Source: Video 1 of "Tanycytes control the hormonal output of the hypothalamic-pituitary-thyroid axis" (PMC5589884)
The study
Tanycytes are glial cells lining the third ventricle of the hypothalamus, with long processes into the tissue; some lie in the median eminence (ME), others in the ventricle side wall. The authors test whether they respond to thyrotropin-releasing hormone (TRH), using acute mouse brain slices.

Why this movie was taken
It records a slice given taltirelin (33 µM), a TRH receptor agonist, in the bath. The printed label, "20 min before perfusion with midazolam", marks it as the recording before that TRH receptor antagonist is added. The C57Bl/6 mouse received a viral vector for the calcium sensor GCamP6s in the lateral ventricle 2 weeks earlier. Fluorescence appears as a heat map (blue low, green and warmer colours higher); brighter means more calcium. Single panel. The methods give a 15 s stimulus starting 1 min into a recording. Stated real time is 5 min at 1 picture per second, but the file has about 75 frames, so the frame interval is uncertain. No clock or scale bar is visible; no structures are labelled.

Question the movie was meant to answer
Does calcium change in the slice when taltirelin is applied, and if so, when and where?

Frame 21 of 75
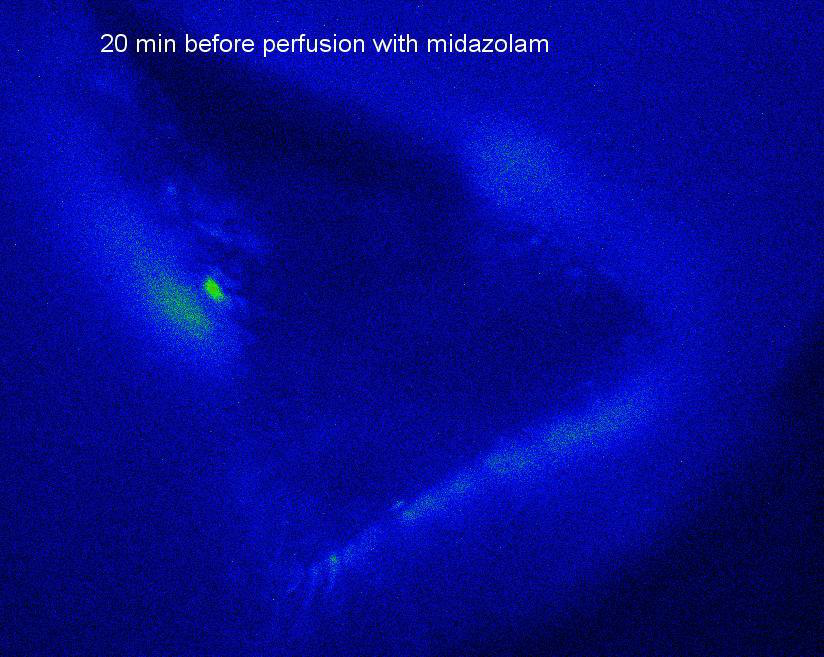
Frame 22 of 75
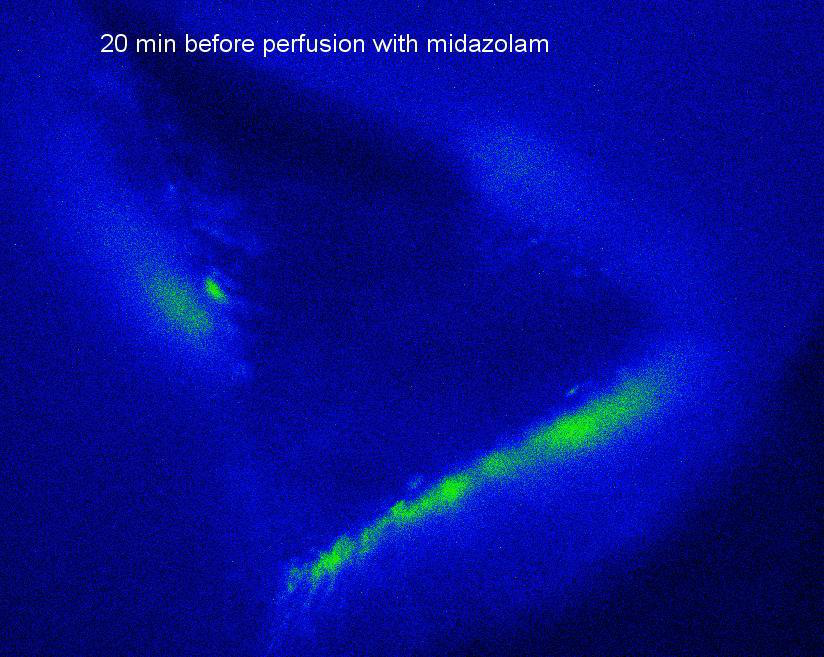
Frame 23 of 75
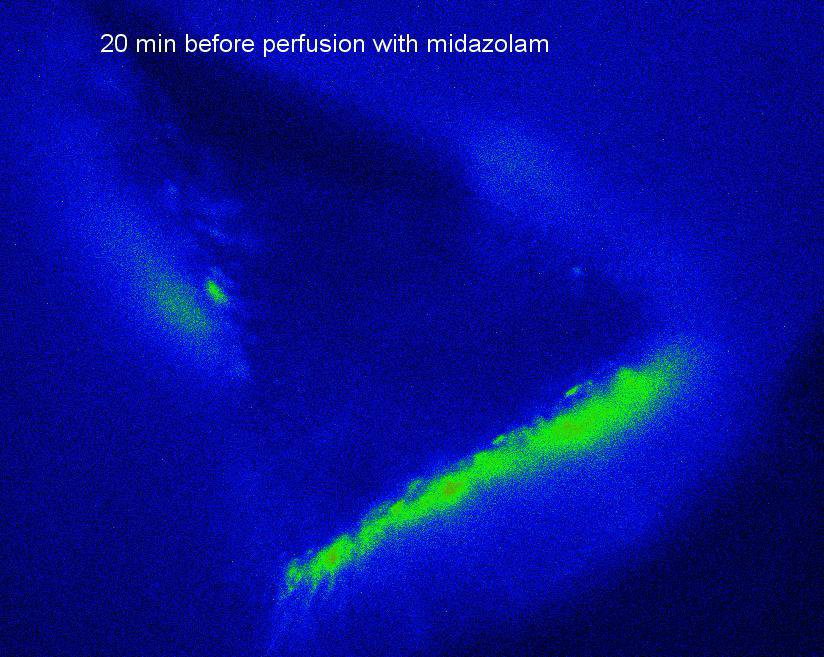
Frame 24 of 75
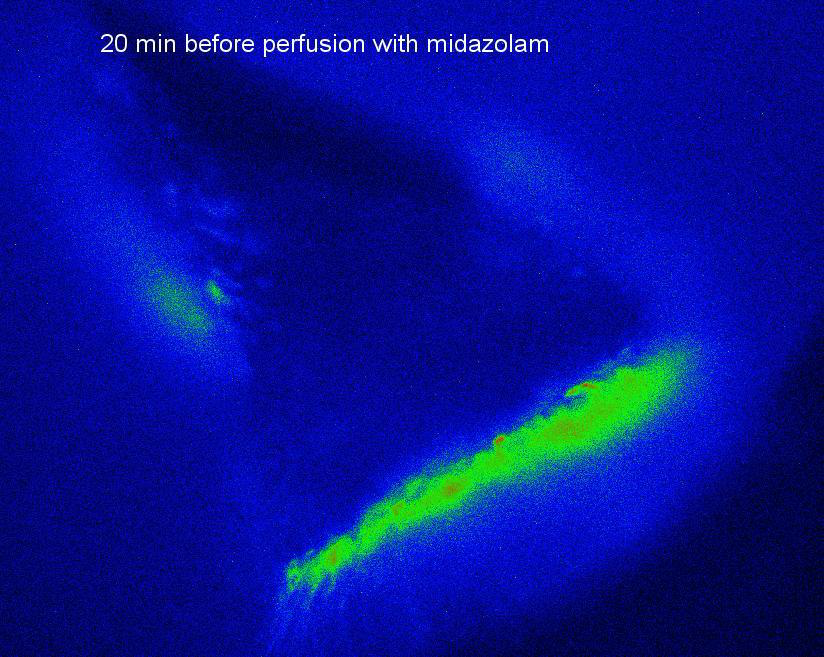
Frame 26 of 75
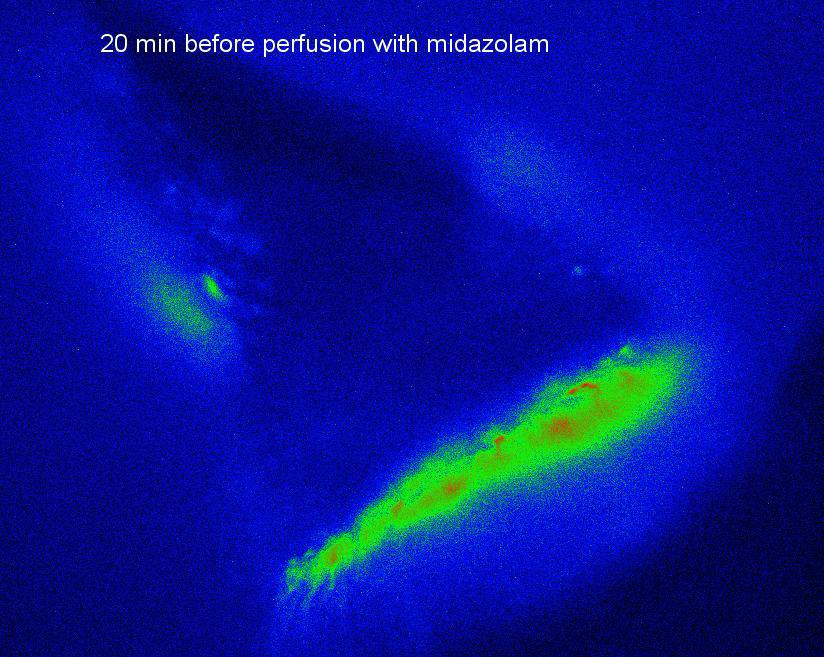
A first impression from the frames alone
Calcium rises in the deeper row first and at the ventricular surface 2-3 frames later, while spread along the floor takes about one frame. Seen: at frames 21-22 the deeper strip lights along almost its whole length. The cavity-facing strip, with the stalked body and curved arm, fills in at about frames 23-26. Established: scattered light rises together with its source, so blur alone would not lag. The order is surprising if drug reaches the apical face directly from cerebrospinal fluid or bath. Inference: receptors may be concentrated on basal or lateral membranes, drug may arrive from the tissue side, a basal-to-apical calcium wave may run within single tanycytes, or the apical layer may be other cells recruited secondarily by ATP or gap junctions.

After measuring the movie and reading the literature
Deeper floor cells respond before the ventricle-facing edge
In one mouse brain slice given a TRH-like drug twice, calcium rose in the main row of cells in the floor of the brain cavity almost all at once, and about two frames (probably about 8 seconds) later in a strip along the cavity-facing edge, both times; why is not known.

The tests that would settle the cause (apical versus basal puffing, receptor mapping, depth-resolved imaging, ATP-receptor block, a second animal) cannot be run on these movies. What follows is a timing observation in one slice.

Tanycytes in the floor of the third ventricle answer the TRH agonist taltirelin with a large calcium rise. The first reader saw the deeper row light before the ventricle-facing edge, and the pixels bear this out. The edge strip reaches half its rise after the row in 12 of 12 segments along the floor, by 1.5-2.5 frames, and again in 12 of 12 in the washout movie. Row half-times differ by only about 0.2 frame along the floor. At a likely 4 s per frame, the delay is about 8 s.

Artefacts fail. The lag survives comparison at equal brightness, the lining hardly moves, and sharp features with glow removed show it too: 9 of 9 and 8 of 8 edge features are later than the row median.

Some results narrow the claim. First-detection times overlap between edge and row, and parts of the edge, such as the tip of the curved arm, light by frame 22. Tissue below the row does not lead it, so this is row before edge, not a sweep from the base. Under midazolam, five timed residual sites lean the same way without significance (p = 0.11).

The delay map is a stable property of this slice: 15 matched features correlate at 0.81 between the two applications. A fixed difference in receptor drive or drug access fits best, as inference. The strong response of the edge is awkward for simple weak drive. Slice depth is a serious alternative, because the late strip lies on the cavity side of the resting row, though its features are as sharp as the row's. ATP recruitment is also open; published ATP waves are similarly slow. In three traceable cells, process did not consistently lead soma, but fast waves would be missed.

The paper measures the whole layer and its maximum. Its structure figure and receptor gel give no timing or receptor position, and its model draws receptors basally. The nearest opened paper, on TRPM5 tanycytes, reports two-way waves and TRH responses, not this order.

Verdict: real and repeatable in one slice, unreported in what I found, cause undecided.

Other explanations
1. Secondary recruitment of edge cells by ATP or gap junctions, about 23%. For: ATP/P2Y1-borne tanycyte waves are established; a 3.6 µm/s ATP wave is reported, the same order as 1.5-2 µm/s here (inferred scale); the row leads and the edge follows. Against: the delay map is nearly the same twice; under midazolam arm and right end fire although little of the row is active. Test not possible here.

2. Optical geometry alone: the edge strip lies at another slice depth and gets drug later, about 20%. For: the strip is on the cavity side of the resting row and includes haze; slice is 150-200 µm thick. Against: its features are as sharp as the row's (ratio 0.62-0.66 vs 0.57). No z data.

3. Basal-to-apical wave in single cells, about 10%. For: two-way waves in single tanycytes are published; in 2 of 3 traced cells the apical end is behind the soma at frame 22 (B 0.46 vs 0.74, C 0.56 vs 0.70). Against: in 0 of 3 traced cells does the process clearly lead the soma across both movies (A leans that way at frame 22, B is level, C lags). 4 s sampling would miss a fast wave.

4. Motion, blur or display artefact, about 2%: tested and rejected.

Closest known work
Nearest: PMC10033832 (opened, passages): spontaneous waves running both ways between soma and process in TRPM5 tanycytes of the ME, and TRH-evoked calcium signals. Same region and hormone; differs because the passages read give no row-before-edge order after TRH. New here: that order and its lag, in one slice.

PMC5589884 (opened; source): same movies; reports response and block, not the order.

PMC5363357 (opened, passages): sweetener puffs give a small primary response then an ATP/P2Y1 wave along the layer; processes carry signals both ways. Different stimulus and direction of spread.

PMC5681271 (opened, passages): amino acids act only when puffed on the cell-body/apical side; ATP wave 3.6 µm/s into tissue. Opposite polarity.

PMC6603095 (opened, passages): review placing TRH-R1 on β2 end-feet and tight junctions at the apex; no timing in passages read.

PMC6275304 (not opened; abstract only): Cx43 coupling of tanycytes.

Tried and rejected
Motion: registration shifts too small (first attempt, a check, failed on a library argument). Colour-map nonlinearity: lag kept at equal brightness. Scattered light: lag kept in local contrast. Process-to-soma wave: three visible cells, no consistent lead. Drug front from the pial edge: tissue below the row does not lead; an early outer-tissue signal at frame 20 of Movie 1 (5.7 SD) was not reproduced in washout (1.6 SD). Midazolam order as a third confirmation: withdrawn as non-significant (n = 5, p = 0.11). Literature: seven tanycyte searches and one on other radial glia returned no report of this order; the search covers titles and abstracts of open papers only.

